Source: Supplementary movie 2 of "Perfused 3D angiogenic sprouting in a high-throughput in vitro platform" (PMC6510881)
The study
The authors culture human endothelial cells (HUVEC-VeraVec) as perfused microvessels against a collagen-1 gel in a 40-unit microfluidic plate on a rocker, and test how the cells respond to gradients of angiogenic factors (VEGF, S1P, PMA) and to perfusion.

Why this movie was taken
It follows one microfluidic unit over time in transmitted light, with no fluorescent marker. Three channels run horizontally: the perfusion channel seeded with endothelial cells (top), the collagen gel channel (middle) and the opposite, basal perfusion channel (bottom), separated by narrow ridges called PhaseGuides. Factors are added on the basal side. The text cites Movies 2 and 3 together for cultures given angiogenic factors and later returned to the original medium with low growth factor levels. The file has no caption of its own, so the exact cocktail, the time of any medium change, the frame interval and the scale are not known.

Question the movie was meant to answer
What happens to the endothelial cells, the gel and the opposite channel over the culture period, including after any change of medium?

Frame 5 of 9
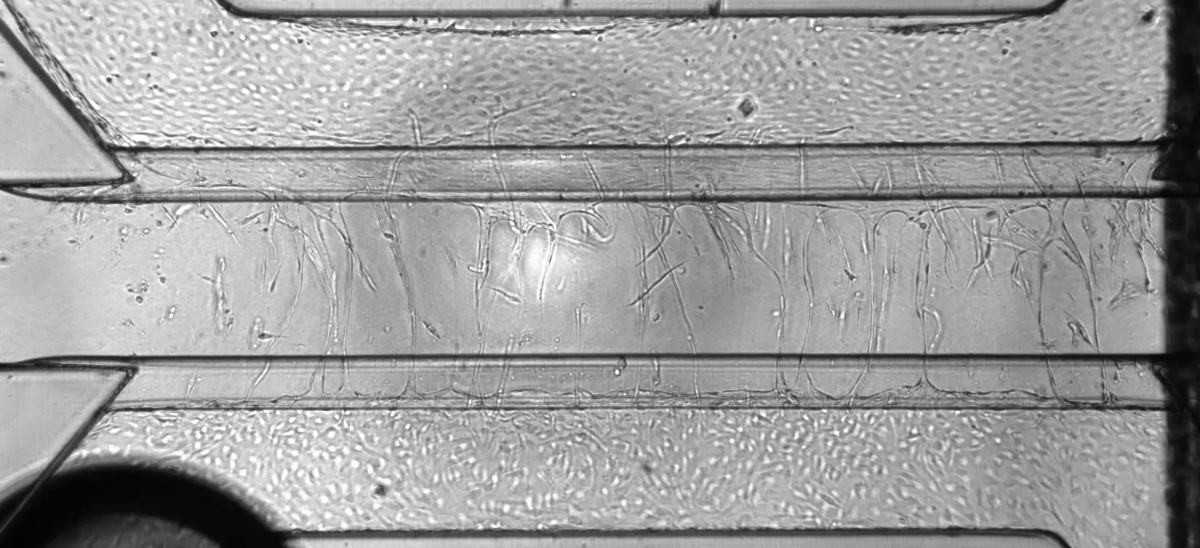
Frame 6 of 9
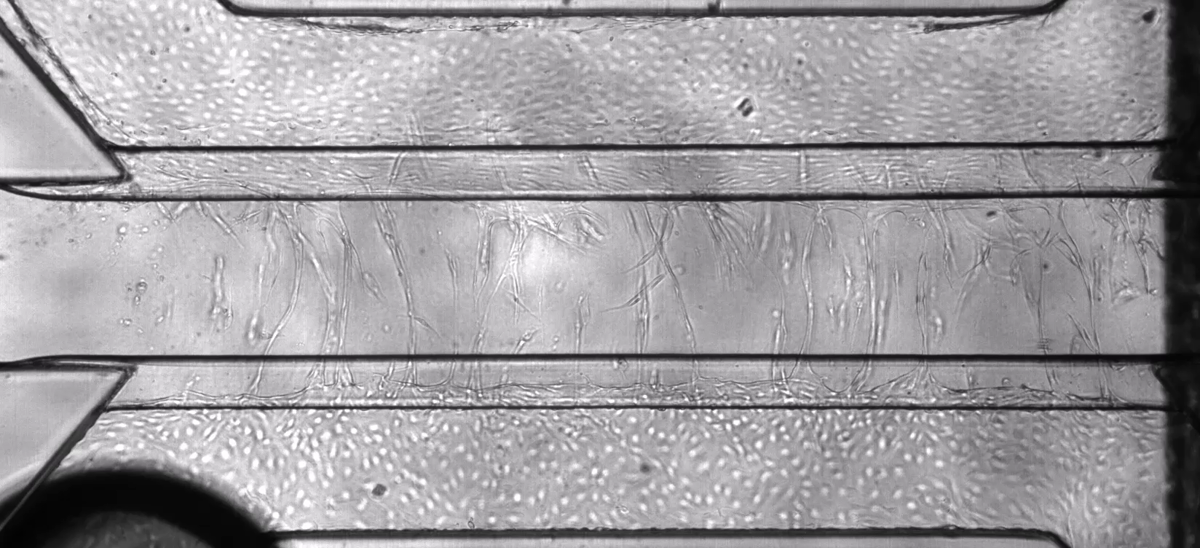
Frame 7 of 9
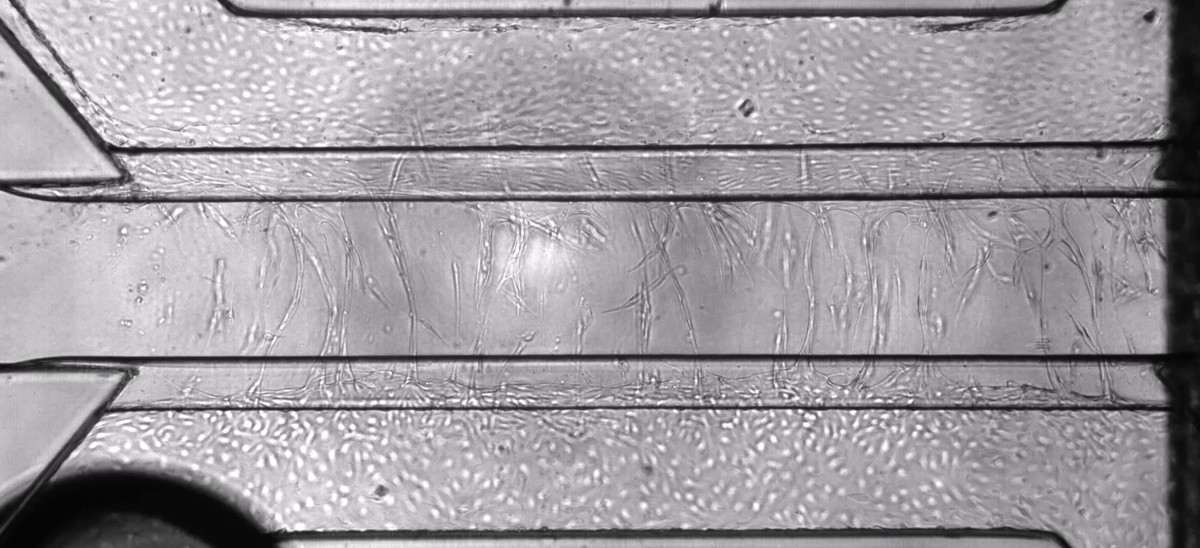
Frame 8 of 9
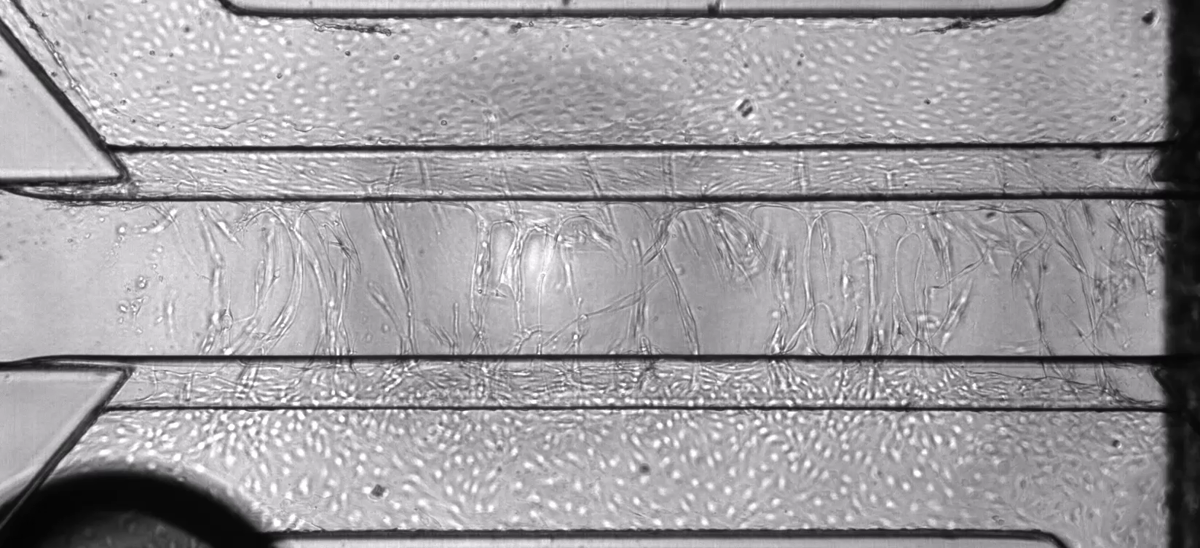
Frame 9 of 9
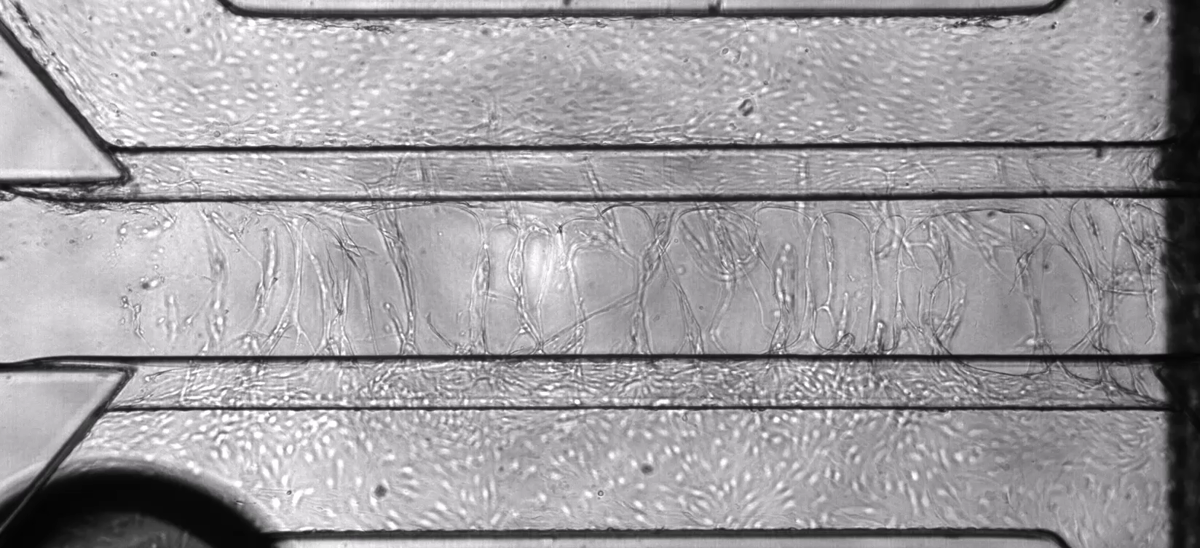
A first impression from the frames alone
The new basal endothelium turns round and invades back into the collagen. Seen: in frame 5 the basal lining covers roughly the outer third of the far PhaseGuide strip. It covers about half by frame 7 and most of it in frame 8, then branched strands and broad-based arches rise from its edge in frames 8-9. Known: sprouting toward a source from the factor-fed side is the expected direction, so invasion away from the source channel is not predicted by a simple gradient. Inference: the new wall may respond to crowding, a reversed or flattened gradient after a medium change, residual protease activity, or traction that draws the collagen edge back. Matrix removal and gel contraction would both move the edge but are different processes.

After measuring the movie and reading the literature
New vessel wall pushes back into the gel
In one of two filmed cultures, the lining that vessel cells formed after crossing a collagen gel spread back by about 60 micrometres over the strip bordering the gel, while in the other it did not advance and later peeled away.

Three things are untested here: the origin of the late strands, whether collagen is removed, and whether factors cause the effect. No label, z-stack or caption allows it. What can be said concerns the edge of the new lining, in 1 of 2 filmed units.

Endothelial cells sprout from the upper channel, cross the collagen and line the lower, factor-fed channel. In frame 5 the edge of that lining lies in the outer quarter to third of the far PhaseGuide strip, and the strip above it is empty except for crossing sprouts. By frames 6-7 it fills nearly half, by frame 8 nearly all. A path trace gives mean coverage of 0.30, 0.46, 0.48, 0.89 and 0.95 for frames 5-9, about 60 µm if the strip is 100 µm wide. The median does not rise from frame 6 to 7. Focus is steady over frames 6-9, so the main step is real; refocusing may add to the 5-to-6 step. The edge is a chain of arches hung from existing sprouts, like those on the parent side from frame 3.

In frames 8-9 broad bases, forks and loops appear above the inner ridge. Texture rises most in the basal gel (20.0 to 31.1), but also mid-gel and apically, strand counts give no clean basal gain, and many strands were present in frame 7. That basal cells sprout back is possible, not shown.

Whole-gel contraction is not favoured: six landmarks, of eleven tried, move at most 2 px over frames 5-8 while the front moves about 27 px. None inside the strip could be followed, so local compaction stays open, as does spreading between gel and plastic. In material 6, dextran fills arched pockets of the strip widely in 1 of 2 connected units and slightly in the other, after nine days of factors. This shows lumen can sit there, not that it advanced.

Material 8 counts against generality. Its lining starts alike (0.36), slips to 0.19 by frame 8, then peels off the walls. Factors kept here and withdrawn there would explain the contrast, but with one unit each, chance variation would too.

A reversed gradient is not needed, since the authors say connection resolves it. The paper, the nearest report, describes the basal monolayer and shows lumen in the strip (Fig. 4d), but not the advance, later strands or peeling. What remains new is a single-unit advance and its unexplained opposite in the sister unit. Labelled basal cells and fluorescent collagen, with factors kept or withdrawn in many units, would settle it.

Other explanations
1) Gel contraction as main cause (about 12%). For: arched edge; material 8 shows strong tension. Against: 6 gel landmarks that could be followed to frame 8, of 11 cell or debris marks tried, move at most 2 px from their frame 6 position in frames 5-8, while the front moves about 27 px. Limits: correlations fall to 0.5-0.9; in frame 9 two of the six are lost; none of the landmarks inside the strip could be followed. Contraction confined to the strip is therefore untested.
2) Spreading over glass or PhaseGuide, under or over intact collagen (about 18%). For: single focal plane, no gel label. Against: dextran pockets in material 6, but those are other units.
3) Focus change revealing an existing lining (about 5%). Against: steady sharpness in frames 6-9 and a visibly empty strip above the front in frames 5-7. May add to the 5-to-6 step.
4) Late strands are branches or thickening of persisting parent sprouts (about 50% for most of them; compatible with the front advance). For: strands at x about 810, 870, 925 exist in frame 7; gel-wide gain. Against: gain largest basally; several bases fan from the lining.
5) Unit-to-unit variation rather than medium explains the difference from material 8. Cannot be excluded with one unit each.
6) Reversed gradient: not testable. The paper says connection resolves the gradient, so reversal is not needed.

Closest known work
Nearest: PMC6510881 (source, opened). Same assay, forward crossing, basal monolayer, and day-9 lumen inside the strip. What is left: the advance over time in 1 unit and the opposite behaviour in its sister.
PMC9547891 (passages opened): same plate and cocktail, factor withdrawal after 4 days; mentions anastomosis and widening on prolonged culture; no basal-wall invasion in the passages read.
PMC7370283 (passages opened): iPSC-EC version; no post-anastomosis result in the passages found.
PMC8876009 (passages opened): sprouts cross fibrin and connect two channels by day 7; no return invasion in the passages read.
PMC8184799 (passages opened): neovessels join parent and source channels over 3 weeks; degradability needed for lumen opening; no return invasion in the passages read.
PMC9741423 (search abstract only, not opened): endothelial expansion of HUVEC-lined vessels on a chip; possibly close, a lead only.

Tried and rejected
Local-RMS coverage saturated on sprouts and PhaseGuide tilt. Change-point edge jumped to the ridge at sprouts. Both were replaced by the path trace, checked by overlay, which itself fails in material 8 frame 9 at x<320. Strand counts were noisy, gave no clean basal gain, and row y=345 was contaminated by the ridge. Template matches inside the strip, at (140,285), (660,316) and on basal dirt were unstable and set aside. Searches on crossing, two-channel anastomosis, return invasion, matrix splitting, withdrawal and lumen widening found no matching report among titles and abstracts; this does not show that none exists.

